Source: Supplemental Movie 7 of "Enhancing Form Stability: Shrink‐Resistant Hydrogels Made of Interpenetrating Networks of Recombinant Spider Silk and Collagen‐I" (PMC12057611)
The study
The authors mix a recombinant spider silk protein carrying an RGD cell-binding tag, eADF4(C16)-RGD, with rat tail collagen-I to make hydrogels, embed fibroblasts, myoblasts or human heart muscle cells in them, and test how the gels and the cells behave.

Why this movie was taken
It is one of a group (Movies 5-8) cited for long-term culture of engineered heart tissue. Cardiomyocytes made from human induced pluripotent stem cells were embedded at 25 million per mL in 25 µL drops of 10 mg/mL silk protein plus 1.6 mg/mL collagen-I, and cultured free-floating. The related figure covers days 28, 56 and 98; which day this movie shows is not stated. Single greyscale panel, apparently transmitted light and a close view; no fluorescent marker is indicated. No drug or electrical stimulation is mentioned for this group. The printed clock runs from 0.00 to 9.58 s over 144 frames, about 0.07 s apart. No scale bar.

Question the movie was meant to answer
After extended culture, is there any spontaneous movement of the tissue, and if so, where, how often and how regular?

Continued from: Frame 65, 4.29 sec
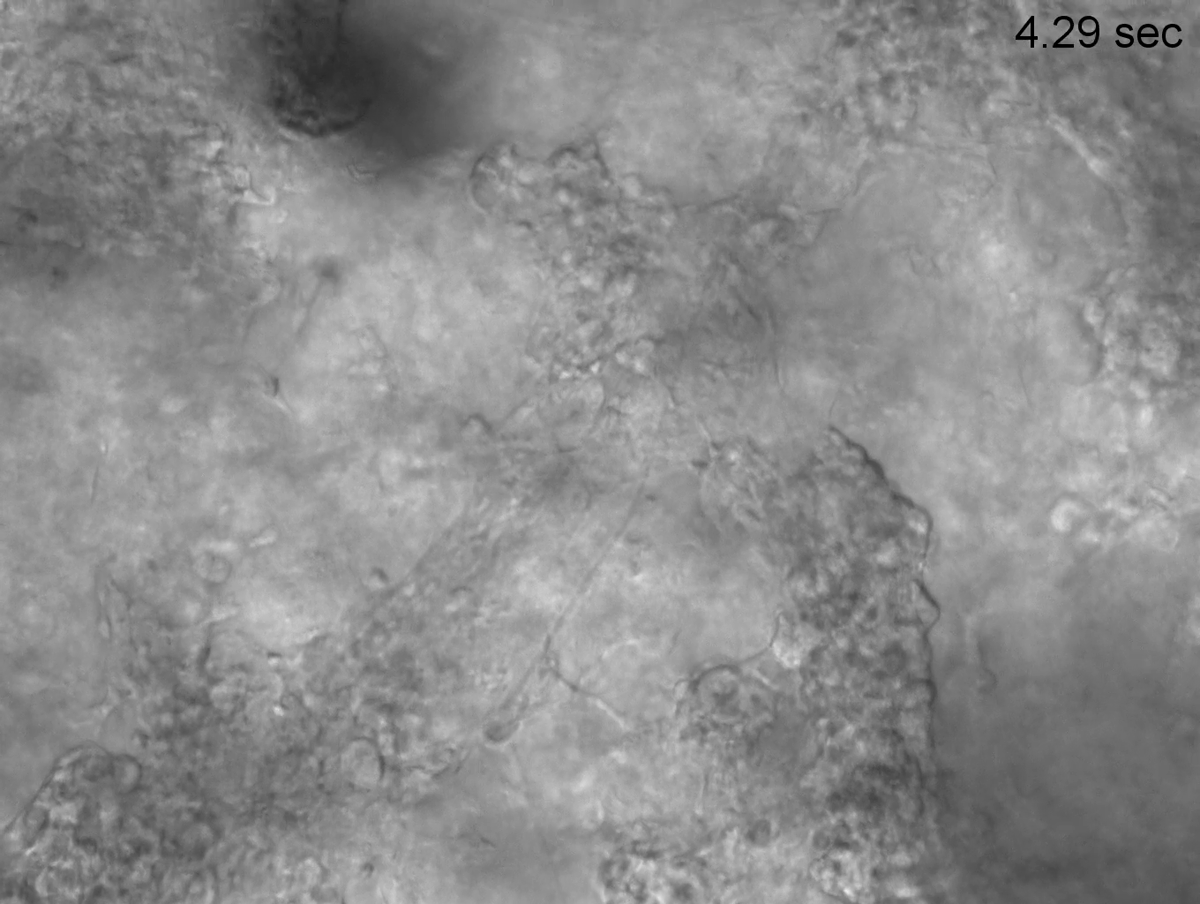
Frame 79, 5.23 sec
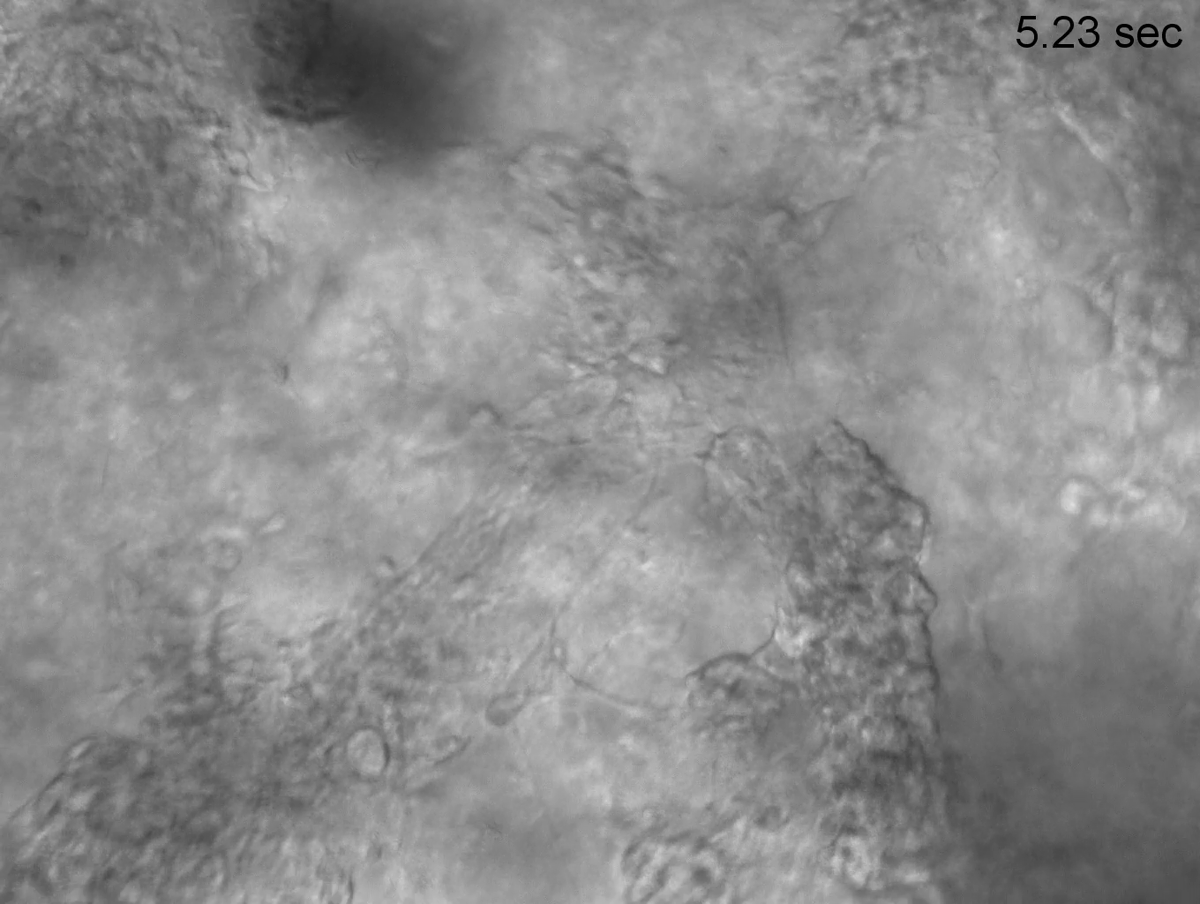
The tissue has rested and begun a fourth beat, giving a third interval between onsets that again lies close to 1.7 s. Cells and strands keep the same arrangement from about 4.4 to 5.1 s, apart from a slow creep shared by the whole view, so the end of the beat, uncertain in the last note, is now confirmed. Pacemaking cells are probably depolarising toward threshold during this pause. Four evenly spaced onsets strengthen the case for a common rhythm at roughly 36 beats per minute, although ten seconds cannot show long-term stability.

The contraction then builds within about 0.14 s. By 5.23 s the upper cluster has slid toward the bordered cluster and its cells streak, while the dark mass shifts the other way. The bordered cluster closes from both sides: its inner lobe moves toward the outer edge while the upper part of that edge draws inward by a similar amount. Cells inside this cluster are therefore probably shortening themselves, not only being towed. The branched strands swing with them. Fast, coordinated recruitment fits electrical coupling, but passive pulling through the gel could also contribute.

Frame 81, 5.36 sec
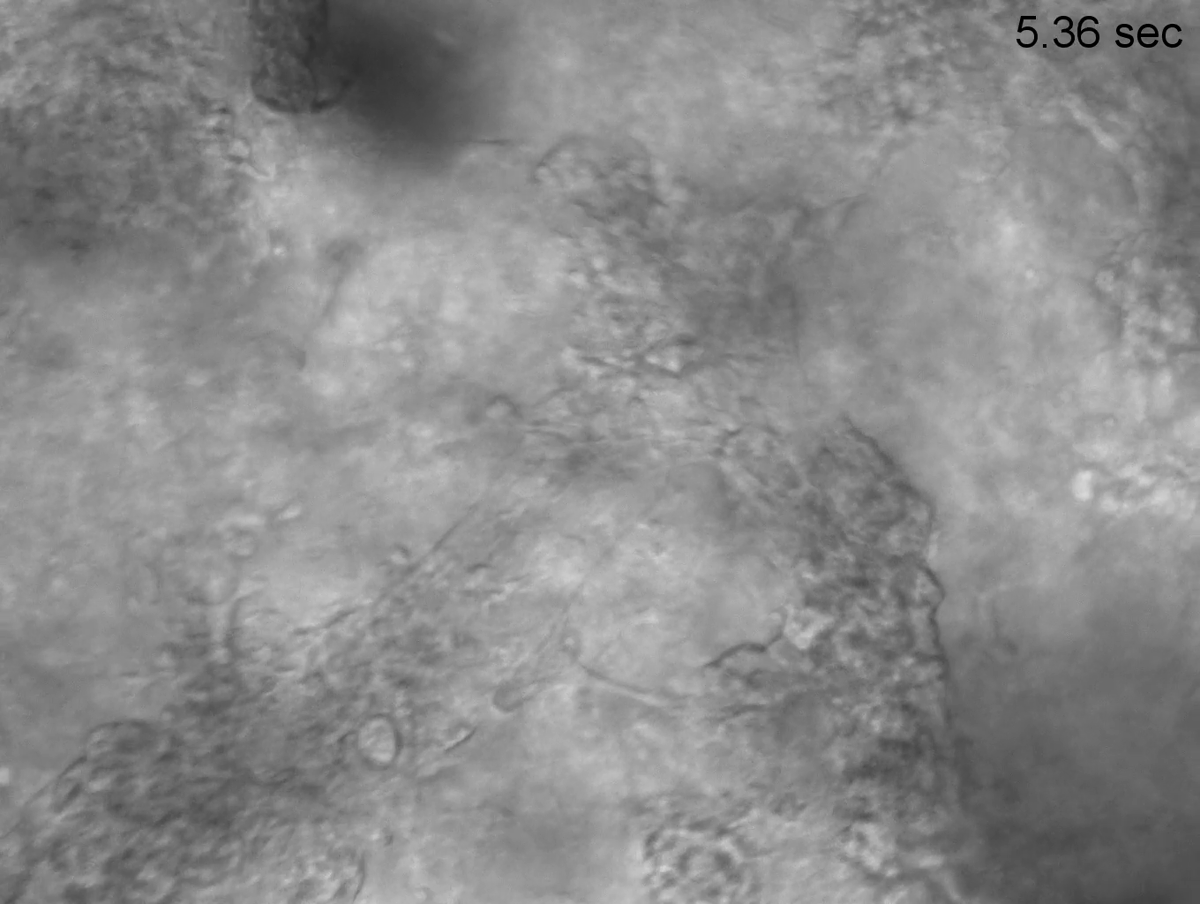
The cardiomyocytes are still shortening in the fourth beat: the tissue moves on in the same direction through both steps from 5.23 to 5.36 s, with no reversal. Calcium is probably still high enough to keep cross-bridges cycling. The earlier peak spacing puts maximal shortening near 5.5 s, but this beat has not visibly reached it.

The upper cluster moves roughly twice as far as the bordered cluster's outer edge, so the gap between them narrows while the dark mass continues slightly the opposite way. The outer edge also gives a little in the shared direction, again fitting a compliant attachment rather than a fixed anchor. The bordered cluster's upper inner lobe loses its crisp outline and the long strand fades, probably as both leave the focal plane, so the pull also has a depth component. The lower cluster's rounded cell and the strand's rounded body travel along, showing continued mechanical linkage, though not whether they contract themselves.

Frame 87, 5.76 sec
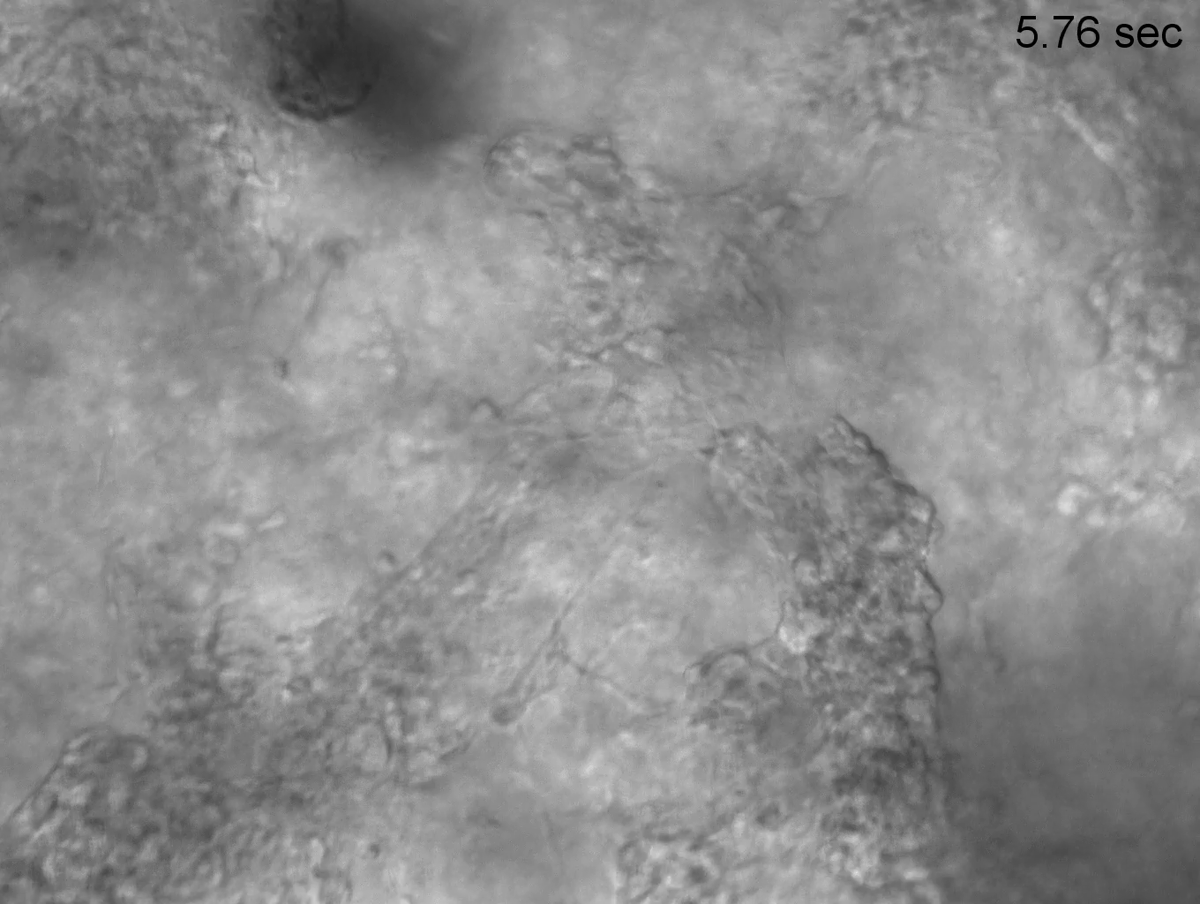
The fourth beat has peaked and the cardiomyocytes are now lengthening, so the earlier prediction of maximal shortening near 5.5 s held. The tissue nearly holds its furthest position from about 5.43 to 5.49 s, giving a third peak-to-peak interval of about 1.7 s. Relaxation starts gently by 5.56 s and is fastest from about 5.63 to 5.76 s, much the same delay after the peak as in beats two and three. Both pacemaking and the relaxation time course therefore repeat within the sampling, suggesting that calcium removal and matrix recoil vary little between beats.

The upper cluster retreats from the bordered cluster toward the dark mass, which returns to meet it, while the bordered cluster's outer edge again moves far less. Its upper lobe regains a crisp outline and the long strand reappears as the lower cluster's rounded cell fades, so different regions re-enter and leave focus during recoil. Full rest is not yet established.

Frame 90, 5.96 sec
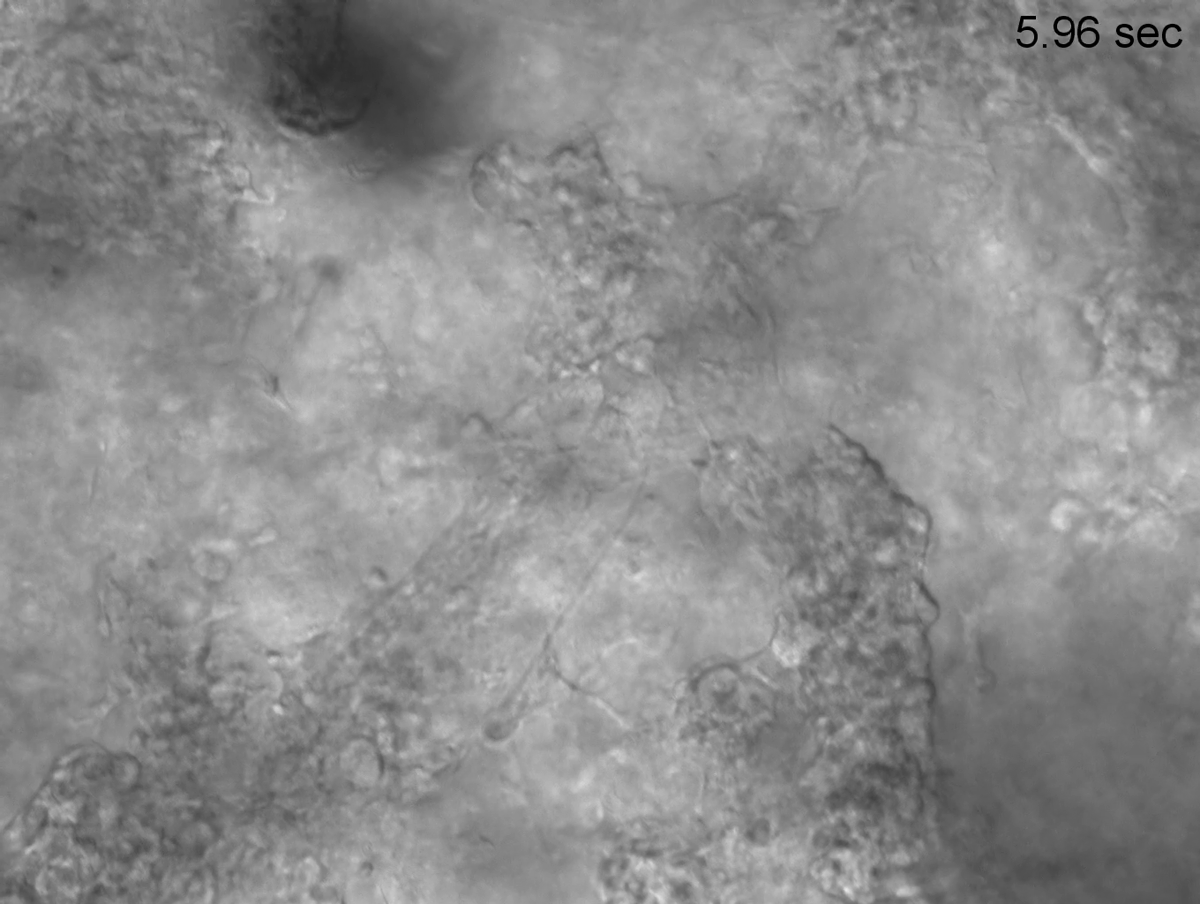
The fourth beat is ending as the cardiomyocytes complete most of their lengthening: the upper cluster's retreat shrinks with each step from 5.76 to 5.96 s. This slow tail falls about 0.5 s after the peak, the same delay as in the third beat, so the whole relaxation course, not just the firing interval, appears repeatable. Residual cross-bridge detachment and viscoelastic recoil of the matrix probably both contribute.

Most of what remains is common motion. The upper cluster moves only slightly further than the bordered cluster's upper outer edge and about as far as its lower edge, while the lower cluster moves a little further still. The strand's rounded body and even the dark mass, which earlier moved against the upper cluster, take part. Local deformation is therefore giving way to a return of the whole piece, probably driven partly by tissue outside the view. The long strand is again straight and joined to its rounded body, showing no visible detachment. Full rest awaits the next frames.

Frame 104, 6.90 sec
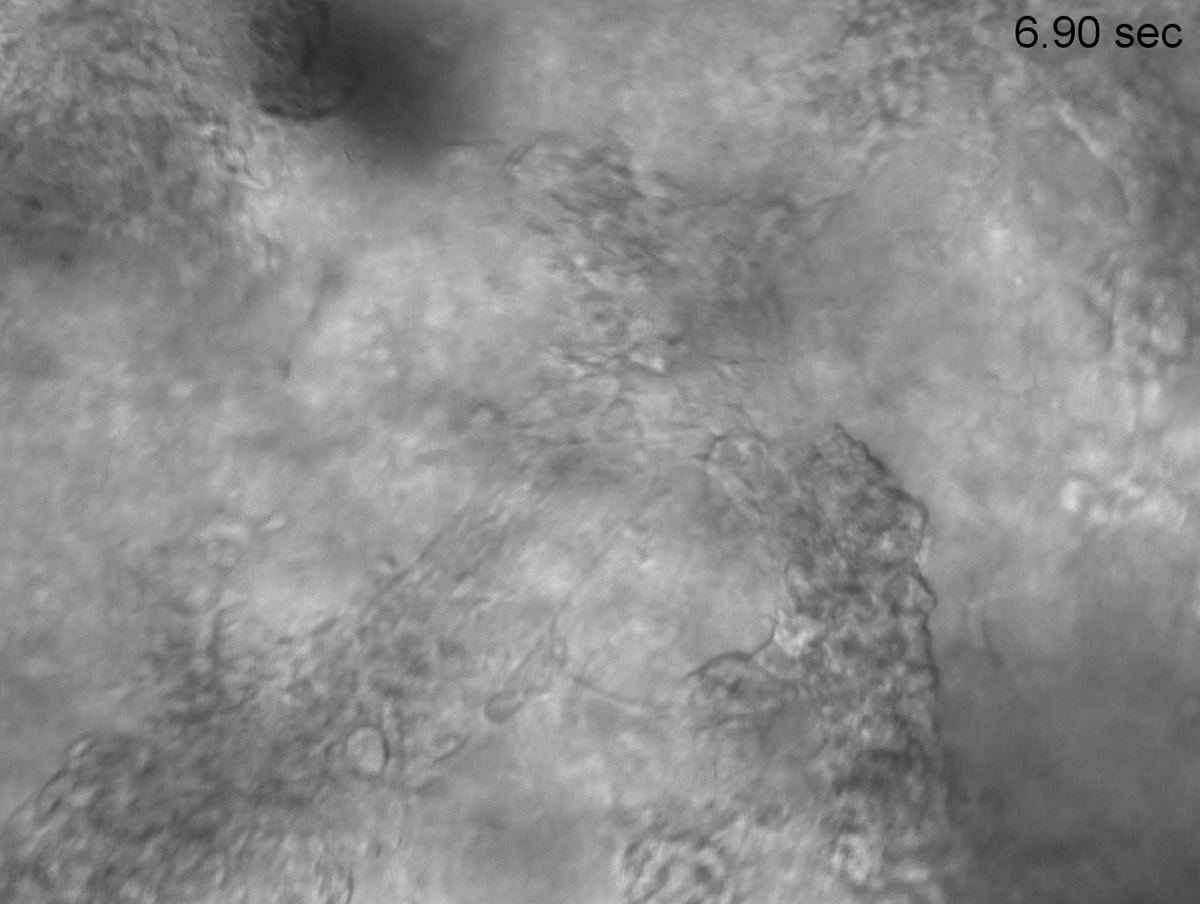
The tissue has completed its fourth relaxation, rested and begun a fifth beat. Cells and strands keep almost the same arrangement from about 6.1 to 6.6 s, with only a slow creep shared by the whole view, confirming the end of the beat left open earlier, while pacemaking cells probably drift toward threshold. The onset near 6.77 s gives a fourth interval of about 1.7 s, so one steady common rhythm remains the simplest explanation over these seconds.

At 6.77 s the upper cluster's cells have begun to soften and shift. The dark mass and the bordered cluster's upper edge start in the same frame, the edge again drawing inward, so neither cluster visibly leads. By 6.90 s contraction is fast and widespread: the upper cluster streaks toward the bordered cluster, the dark mass moves oppositely, and the lower cluster streaks too. The bordered cluster's inner lobe has moved toward the outer edge, and the strand between branch point and lobe has swung flatter and come into view over a greater length. It probably follows the lobe, partly through movement in depth.

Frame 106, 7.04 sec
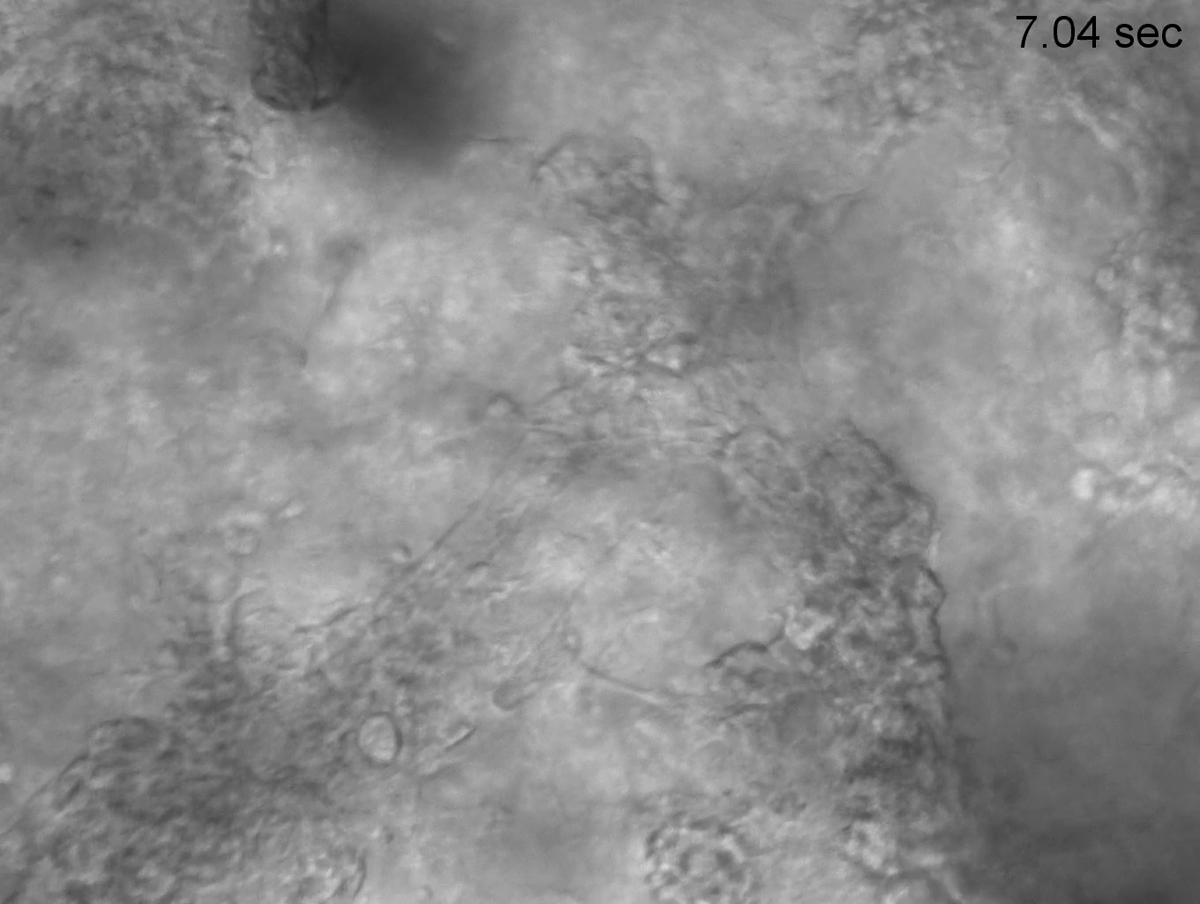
The cardiomyocytes are still shortening in the fifth beat: both steps from 6.90 to 7.04 s continue the earlier motion without reversal. The upper and lower clusters move fastest around 6.90 to 6.97 s and begin to slow only in the second step, when their streaked cells become more distinct. Force is probably now approaching its maximum as tension in the stretched matrix increasingly opposes the cross-bridges. Earlier peaks predict maximal shortening near 7.15 s, not yet visible here.

The upper cluster again moves about twice as far as the bordered cluster's upper outer edge, narrowing the gap, while the dark mass draws slightly away. The lower cluster's rounded cell and the bordered cluster's inner lobe travel along, and that cluster's upper part blurs as it probably leaves the focal plane, as in beat four. The strand between the branch point and the lobe keeps a shallow curve as it is carried along, so its shape does not show whether it bears tension.

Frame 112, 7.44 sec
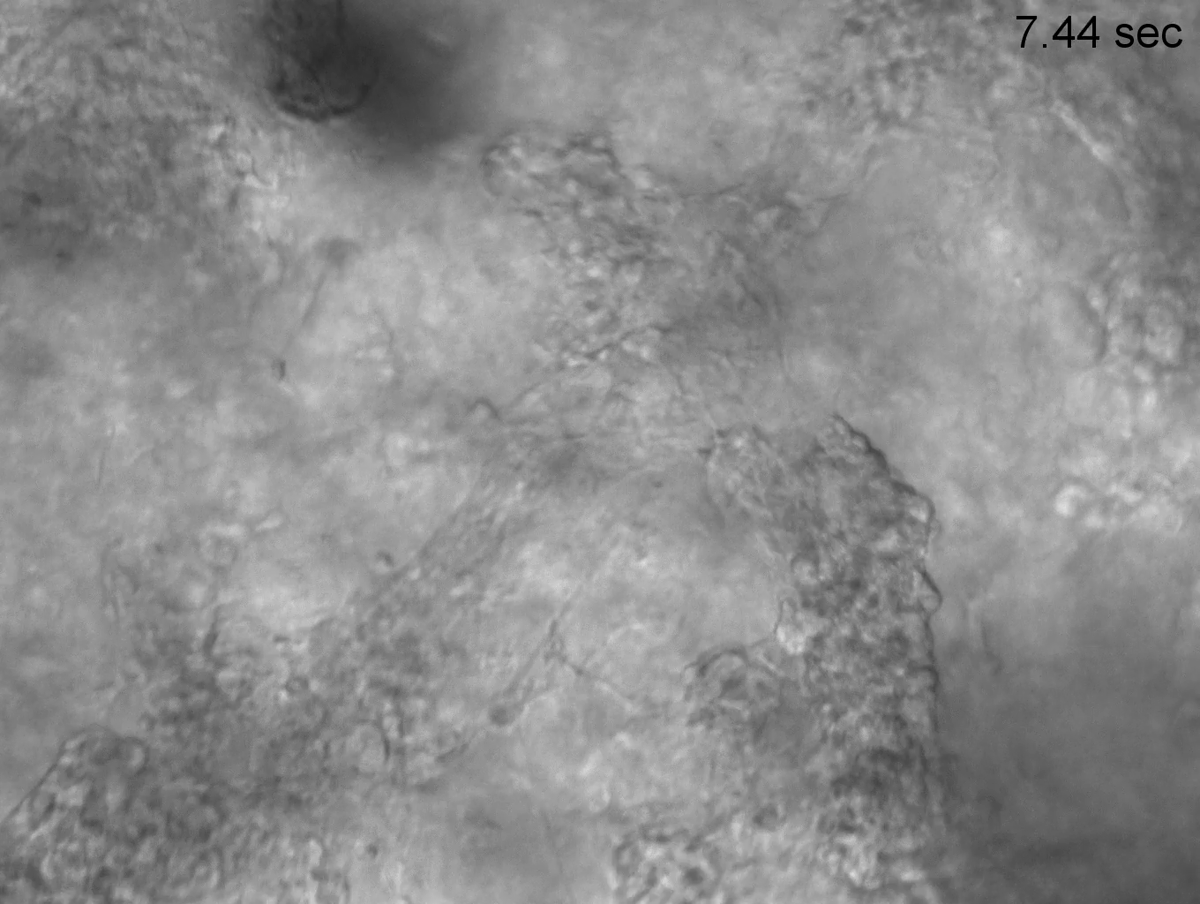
The fifth beat has peaked and the cardiomyocytes are now lengthening, as the predicted maximum near 7.15 s implied. The tissue nearly holds its furthest position from about 7.10 to 7.17 s, giving a fourth peak-to-peak interval of about 1.7 s, so a steady common rhythm again accounts for the timing. Relaxation starts gently by 7.24 s and is fastest from about 7.30 to 7.44 s, when the upper and lower clusters streak. This delay matches earlier beats, suggesting that calcium removal and matrix recoil remain consistent.

The upper cluster retreats from the bordered cluster as the dark mass moves toward it, while the bordered cluster's inner lobe recoils further than its outer edge, so that cluster widens again. The long strand reappears and the lower cluster's rounded cell fades, probably through movement in depth. The strand between branch point and lobe stays gently curved at peak and during release, so it gives no clear sign of slack being taken up or let out. Full rest is not yet established.

